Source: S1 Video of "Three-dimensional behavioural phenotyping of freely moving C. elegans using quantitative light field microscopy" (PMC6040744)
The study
The authors add a microlens array to a standard microscope, so that each camera exposure holds many views of the sample, and compute from it the 3D posture and movement of freely moving C. elegans.

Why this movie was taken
It illustrates the processing steps on one wild-type (N2) adult swimming in M9 buffer. No fluorescent label; differential interference contrast, 10x objective. Left: on-axis pinhole view (grey; one pixel taken from under each microlens, hence the coarse pixels) with the computed outline of the worm in yellow. Right: combined depth map of the same frame, made from defocus and parallax cues within the outline; colour bar from -150 µm (dark blue) to 250 µm (dark red), with uniform dark blue around the worm as background. Field of view about 1.3 mm across; the panels look stretched vertically. Filmed at 100 frames per second, down-sampled to 20 for analysis and displayed at 20; no clock or scale bar.

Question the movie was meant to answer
Where is each part of the swimming worm, laterally and in depth, in each frame, and how does its posture change over time?

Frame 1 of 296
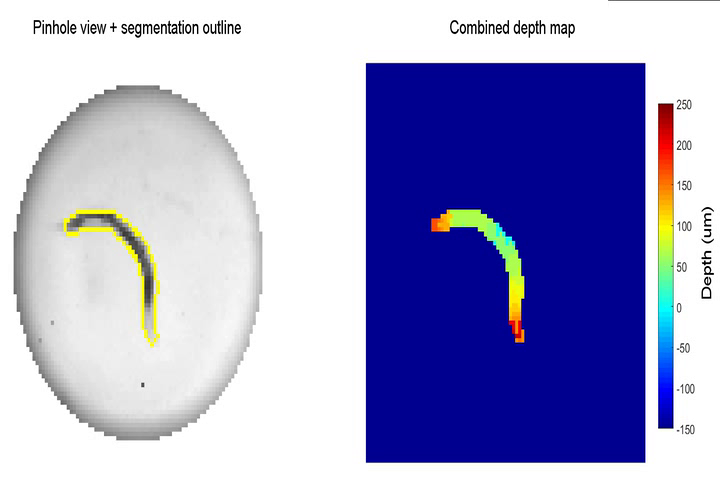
An adult *C. elegans* swims by throwing its body into alternating dorsal and ventral bends. Four longitudinal strips of body-wall muscle pull on a flexible cuticle kept taut by internal pressure. From other work, cholinergic motor neurons excite muscle on one side while GABAergic neurons relax the opposite side, and stretch feedback helps carry the bend from head to tail. In water, bends are long and C-shaped and usually repeat about twice a second, so 20 frames per second should give roughly ten postures per cycle. On agar the worm lies on its side and bends in one plane; in buffer it is free to roll and leave that plane, which is what the depth measurement probes.

The worm is now in a single broad C-bend, so the muscle on the inner side of the curve is probably shortened, though one frame cannot show whether the bend is growing or relaxing. The body also arches in depth: mid-body lies near 0–70 µm, while one end reaches about 150 µm and the other about 200 µm or more. The mixed values at that pale, tapering tip make its exact depth uncertain. The dark trunk is probably granule-rich intestine; head and tail cannot yet be assigned.

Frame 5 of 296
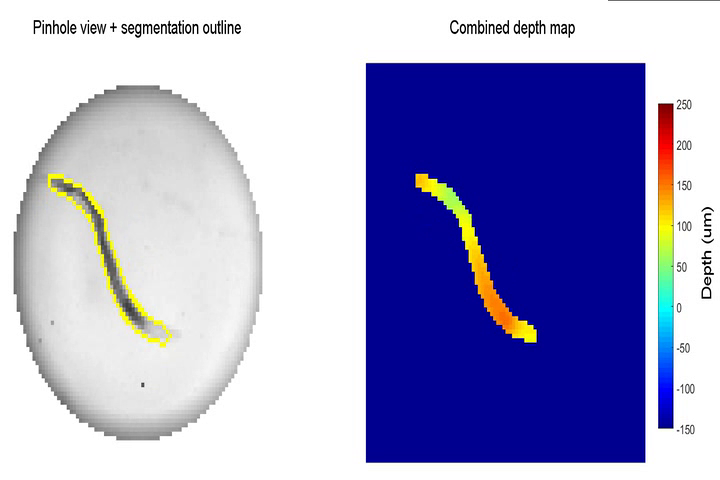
The worm is replacing one bend with its opposite. Over about 0.2 s the pale end swings outward first, then a counter-bend builds behind it while the original C-bend flattens and shifts toward the dark end, leaving an S. The bend is therefore travelling from pale end to dark end. If this is forward swimming, the pale end is the head, its transparency fitting a pharynx without gut granules; a backward wave from the tail remains possible. Muscle on the formerly stretched side near the pale end is probably now contracting as its opposite relaxes, with trunk segments following in turn.

The wave also has a depth component. The lowest region (about 50 µm) moves from mid-body toward the dark end, while a 150 µm crest forms behind the pale tip, which drops to about 100 µm. The bending plane is thus probably tilted or twisted. The starting tip value above 200 µm was probably partly error, and the outline now misses the faint tip.

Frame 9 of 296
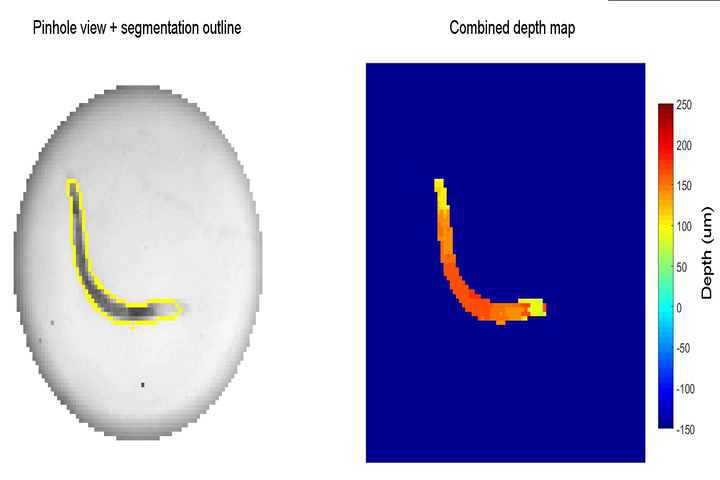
The worm has completed the reversal: the S has become a single C-bend opposite to the first, so the muscle strips on the other side now probably dominate along the trunk. The counter-bend deepens mostly in the first step, in which the body wave advances about twice as far as in the others, so a sample may be missing there and the muscle need not have contracted in a burst. Its apex then slides more slowly from behind the pale end toward mid-body as the dark end straightens. By the last step the pale end is uncurling, perhaps starting the next stroke. The dark end tapers into a thin, faint point, probably the tail, which supports calling the pale end the head.

The depth profile has inverted too. Mid-body is now highest, about 160–180 µm, with both ends near 100 µm, as expected if one bending plane is tilted out of the image; the abrupt jumps at the pale tip are probably estimation error. Opposite bends 0.4–0.45 s apart suggest a cycle of 0.8–0.9 s, slower than the twice-a-second rate quoted for water.

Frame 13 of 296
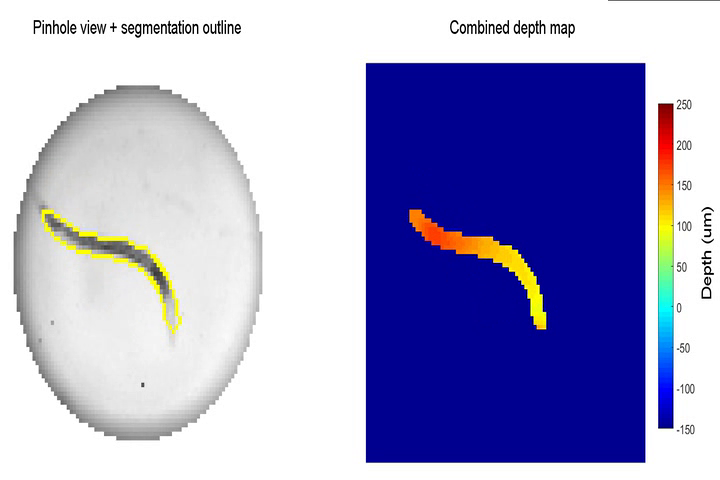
The worm is starting the return stroke. The pale, probable head end leads again: it uncurls, swings across to the other side, and a new bend builds behind it while the old bend shifts toward the dark end, giving an S that mirrors the one eight frames earlier. This second tailward wave strengthens the case for forward swimming. Muscle on the side now concave near the head is probably contracting, while the opposite side still dominates near the tail. Most of the change comes in one step, with little in the next. It follows the previous oversized step by five frames, which suggests that a sample is missing at regular intervals rather than that the muscle contracts in bursts. The half-cycle is then nearer 0.5 s than 0.4 s.

Depth follows the same wave: the 160–170 µm crest slides from mid-body toward the tail, while the head dips to about 70–80 µm, then returns to about 100 µm. Lateral and depth bending thus travel together, supporting a tilted bending plane; the tail remaining higher than the head could also reflect whole-body pitch.

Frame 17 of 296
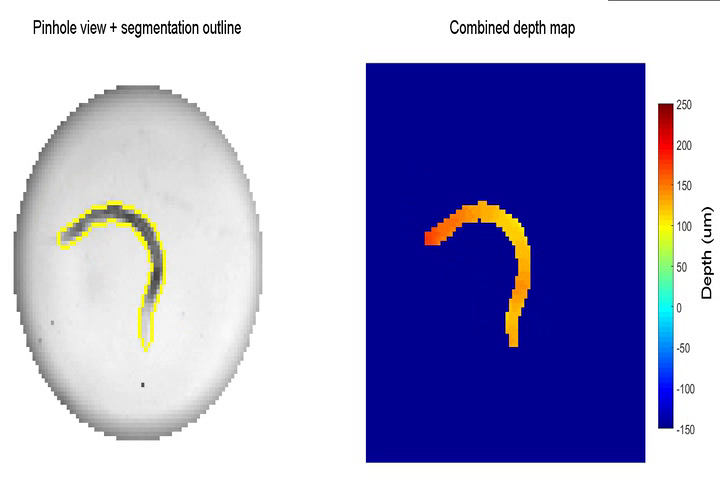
The worm completes the return stroke: the old bend runs out through the tail, and the new one spreads into a single C. The tail first straightens over about 0.1 s, then swings into the new curve, so the muscle on the concave side now probably dominates along most of the trunk. The pale head is already straightening out of that curve, leaving a slight counter-bend at the neck that probably begins the next stroke. A same-sided C returns 16 frames after the first. Three of those steps carry about twice the usual wave advance, so a sample is probably missing in each and a full cycle lasts about 0.95 s, close to one per second.

The depth trough follows the bend, moving from the head (about 100 µm) to mid-body (about 115 µm), while the head rises to about 125–130 µm and the tail tip stays near 170 µm. This trough is much shallower than in the first C, so the worm has probably rolled its bending plane closer to the image plane, by roughly 25°; error in the early depth estimates could also contribute. The persistently high tail fits whole-body pitch.

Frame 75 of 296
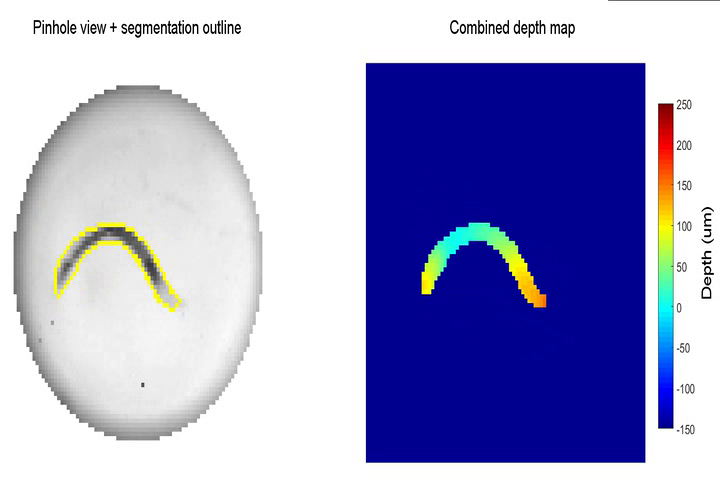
The worm is still swimming with the same gait and pace some 3 to 3.5 s later, but it is now rolling strongly about its long axis. In the latest cycle, a depth trough at mid-body (near 0 µm) gives way to a crest of about 200 µm and then a new trough, each travelling from pale head to dark tail, so the muscle sides still alternate about once per second. The two troughs mark the same muscle phase, yet their lateral bends face opposite ways, and the crest between them shows only a shallow lateral arch. Following the bends one by one, the bending plane first turned by about 70° over three cycles, then by about 90–100° within this one, in the same direction throughout. Trough depths stop close to 0 µm, so their real depth may be greater.

The trigger is not visible. From other work, ventral-cord motor neurons serve dorsal–ventral bending, but sublateral SIA neurons reach each muscle quadrant separately and are needed for turning onto the other side (PMC5384828), and some swimming N2 worms insert left–right head bends and flip over (PMC12593005). Uneven drag is another possibility. The tail now swings between about 0 and 150 µm, so the earlier pitch did not last.

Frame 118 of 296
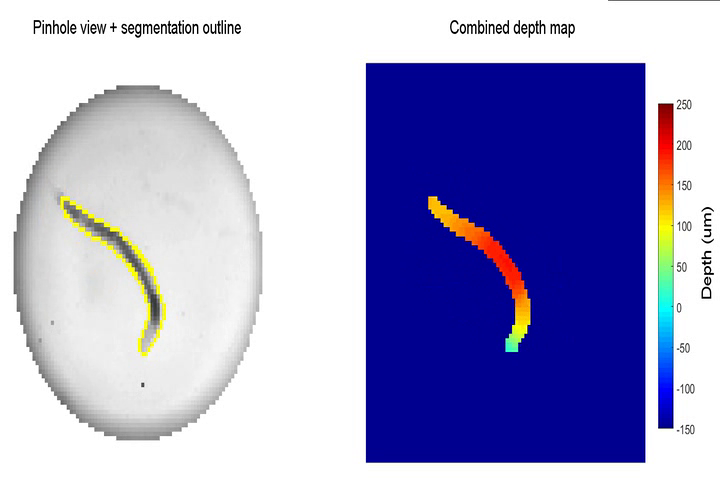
The worm keeps swimming forward at the same pace some 2 to 2.5 s later, and its roll has slowed without stopping. Soon after the last view its bends lay almost flat in the image, with the whole body near 110–140 µm, and the plane then tilted on past flat, turning about 20° per cycle in the same direction. Each bend still starts at the pale head and runs to the dark tail: in the latest cycle the head uncurls from a deep C, swings across through an S into an opposite C, then swings back. Two similar-sided bends one cycle apart both carry a mid-body crest near 190–200 µm, while the opposite bend carries a trough near 60–75 µm. Dorsal and ventral muscles are therefore probably alternating in one tilted plane.

At the earlier frame the same lateral turn went with a trough. Counting the bends in between shows that the same muscle side is active in both, so the change comes from roll. Roll thus varies in speed, while the muscle rhythm continues unchanged. The latest bend is laterally shallower and the head drops to about 30 µm, so the plane may be tilting further into depth, though this bend may still be building.

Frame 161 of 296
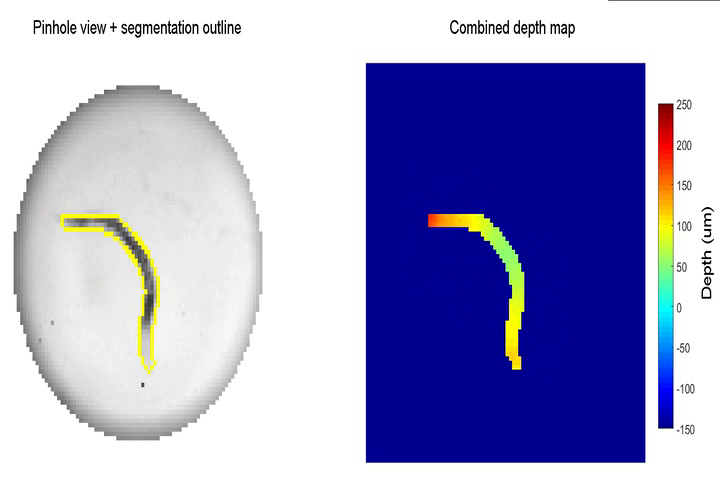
The worm has kept alternating its muscle sides while its bending plane has rolled through the vertical, as the earlier tilt into depth suggested. For about a cycle it looks almost straight and shortened from above, but the bends continue in depth: a mid-body crest near 180–200 µm is followed by a trough near 0 µm with both ends at least 100 µm higher, a full C-bend seen nearly edge-on. The next stroke brings a lateral C with a crest near 170 µm, and then the opposite C with a trough near 60 µm. The roll did not stop at the vertical: it turned about 130° in two and a half cycles, in the same direction as before.

The present curve turns the same way as the one two and a half cycles ago, but with a trough in place of a crest, so the opposite muscle side is probably shortened. Bends still run from pale head to dark tail, and the beat stays near one per second. The seen-from-above length falls by about 15% while the bends are edge-on and the measured depth does not fully make up for it, so depth is probably compressed or the blurred ends are missed. The head is already straightening for the next stroke.

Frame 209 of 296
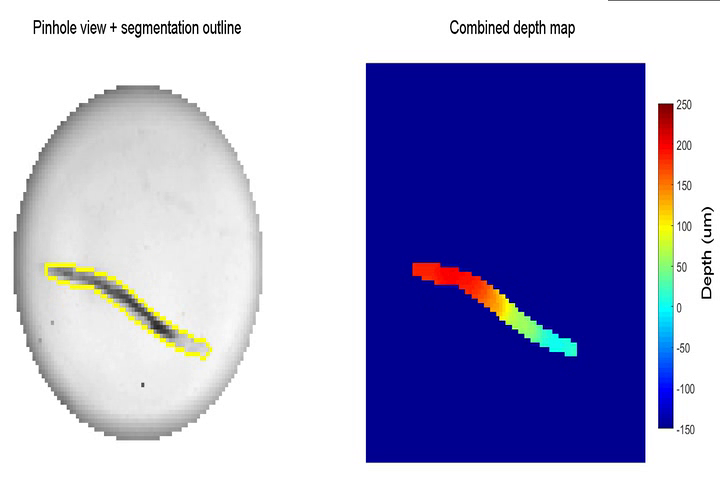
The worm keeps the same forward swimming rhythm after another two and a half to three seconds, with its bending plane turning slowly and its whole body pitched. Over the latest cycle the head curls across in depth and laterally, forming a U with a trough near 60–70 µm. It then recurls to the other side, and a crest grows to about 190–205 µm as it moves tailward. Dorsal and ventral muscles are probably still alternating in one tilted plane. Similar postures return after 15 frames, again close to one cycle per second.

At the previous frame this lateral turn carried a trough, and now it carries a crest. Three cycles separate them, so the same muscle side is probably active and the plane has rolled past flat, by about 50° in the same direction as before. Roll is thus slow while the bends lie near the image plane and was faster near the vertical, although compressed depth values would exaggerate that contrast.

The tail stays near 130–210 µm while the head ranges from about 0 to 100 µm. Averaged over each cycle, the tail has been about 75–105 µm above the head on the depth scale throughout this stretch, which fits a sustained pitch. The nearly straight present posture is a passing changeover between bends.

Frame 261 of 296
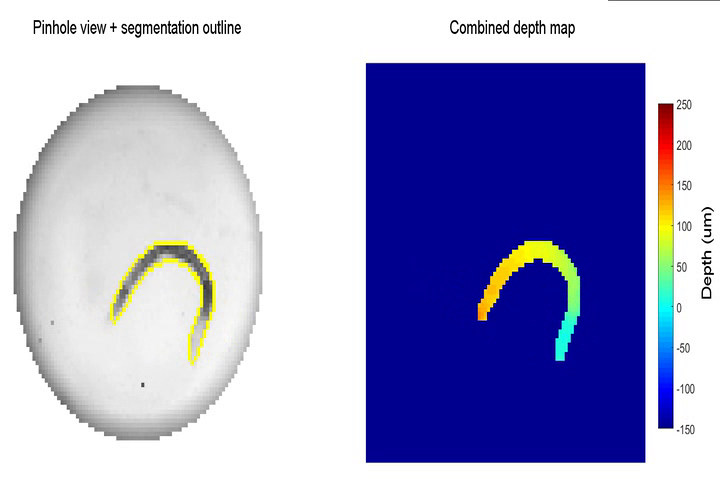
The worm has rolled through the vertical once more in the past 52 frames and now swims forward with its bends mostly across the image and its body pitched in depth. During the roll it again looked nearly straight from above for about a cycle while depth crests and troughs kept following each other, so the muscles did not pause. The head then hooked sharply sideways and lateral beating resumed. Roll turned the plane by about 150°, in the same direction as before, and has since slowed.

Over the latest cycle the pale head uncurls from a C, bends to the other side and swings back, each bend following toward the tail. Both opposite Cs slope from a head near 0–30 µm to a tail at about 100–170 µm. Because this slope does not reverse with the stroke, it probably reflects whole-body pitch rather than alternating muscle contraction. The head values stop close to 0 µm, where the estimates pile up, so the true pitch may be steeper.

The first C has mid-body near 0 µm, well below the line joining its ends, whereas the similar-sided C one cycle later has mid-body near 90 µm, close to that line. The bending plane has thus probably turned toward the body's sloping long axis. Roll changes the stroke's orientation without visibly disrupting its rhythm.

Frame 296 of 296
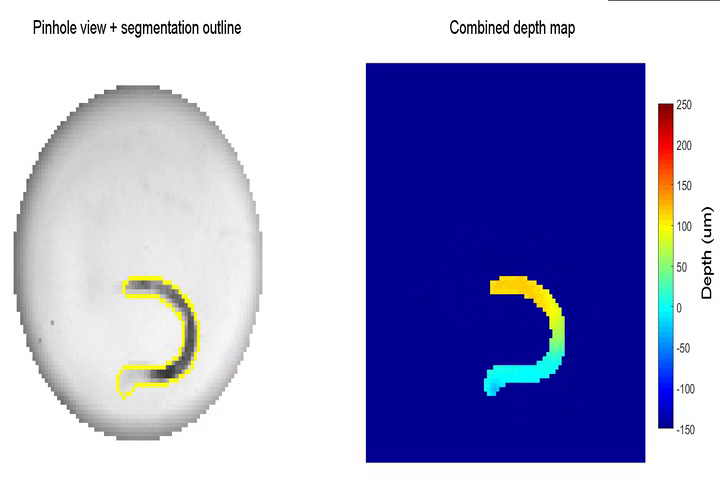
The worm is still swimming forward, and unequal bends to its two sides are probably turning it. In the latest cycle the pale head straightens out of a deep C and swings outward, but the opposite bend stays broad and open, with a lateral arch about 60% as deep. The head then recurls quickly, making a deep C on the original side within 0.1–0.15 s, and the bend spreads toward the tail. The present C also faces a different way from the similar one two cycles ago, having turned toward its concave side, and the head-to-tail axis has swung the same way by some 30°. Stronger or longer contraction there could explain this; part of the shallow bend also lies in depth, with mid-body near 0 µm, well below the line joining its ends. Depth there is flat at 0 µm over half the body, so its true shape is uncertain.

Head-to-tail pitch persists in both half-strokes, with the head at about −40 to 10 µm and the tail at 100–210 µm. The depth span is greatest as the body straightens, as expected for a pitched worm uncurling. Roll has almost stopped, with the bending plane changing by less than about 20° over two cycles. Similar phases recur every 17 frames, about one second, so posture and orientation vary more than the rhythm.

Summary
The worm swims by shortening its dorsal and ventral body-wall muscles in turn. Motor-neuron excitation, inhibition of the opposite side and stretch feedback, known from other work, probably carry each bend tailward. Here bends start at the pale, probable head and reach the dark tail, alternating without a pause from first frame to last about every 16 frames. Every fifth step carries about twice the usual wave advance, so one sample in six seems to be missing: a cycle then lasts about 0.95 s (one per second) rather than 0.8 s, and the movie about 17.7 s rather than 14.75 s.

What changes is the stroke's orientation. The bending plane rolls in one direction by about 1.6 turns, slowly while bends lie near the image plane and faster as it passes through the vertical (frames 60–73, 131–150, 216–237). Roll nearly stops over the last two cycles, when bends lie mostly across the image. From about frame 161 the body is pitched, with the head at lower depth values than the tail. Near the end, unequal bends probably turn the worm. The body centre travels only about 0.3 mm net, headward and less than a body length, most of it after frame 209.

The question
Partly answered. Lateral position and posture are clear: the worm goes from a C (frame 1) to an S (frame 13), an arch (75), a changeover (209) and a deep C (296). Depth is convincing in form along the trunk, where values vary smoothly and follow the bending wave: at 209 it runs from about 190–200 µm at the tail to about 10 µm at the head. Its scale is less secure. Values pile up at 0 µm, including about a quarter of the midline in the last quarter of the movie (228, 287), so troughs and the low head may be deeper than shown. Edge-on bends also come out about 10% too short in 3D, as if depth were compressed or blurred ends were lost. Depth is weak at the faint tips, which the outline can miss (13) and where it can jump (1). No independent measurement checks accuracy, and dorsal and ventral sides cannot be identified.

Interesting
1. The worm rolls half a turn about every 70–85 frames (4–5 s) without losing its rhythm. Following bends one by one through the edge-on stretches shows depth crests and troughs continuing, which argues against pauses. Fairly sure of the roll, less of its uneven speed, since compressed depth would exaggerate it. Quadrant-specific sublateral neurons (PMC5384828) or the left–right head bends that make some swimming N2 worms flip (PMC12593005) could drive it, or uneven drag. Test: fit roll and twist in every frame with a vulval or one-sided muscle marker, and silence SIA neurons.

2. The worm beats at about half the usual two per second and makes little progress. Cool or viscous buffer, confinement or its physiological state could contribute. The exact rate depends on the missing samples, the cause is unknown, and stage movement could hide travel. Test: record frame times, vary temperature and chamber depth, and track beads.

3. The late pitch and unequal bends could be steering or passive tilting. In other work motile worms turn to swim along gravity while immobile ones do not (PMC8439010), but which way is down is not given here. Low confidence. Test: record many worms, invert the chamber, and image muscle calcium.

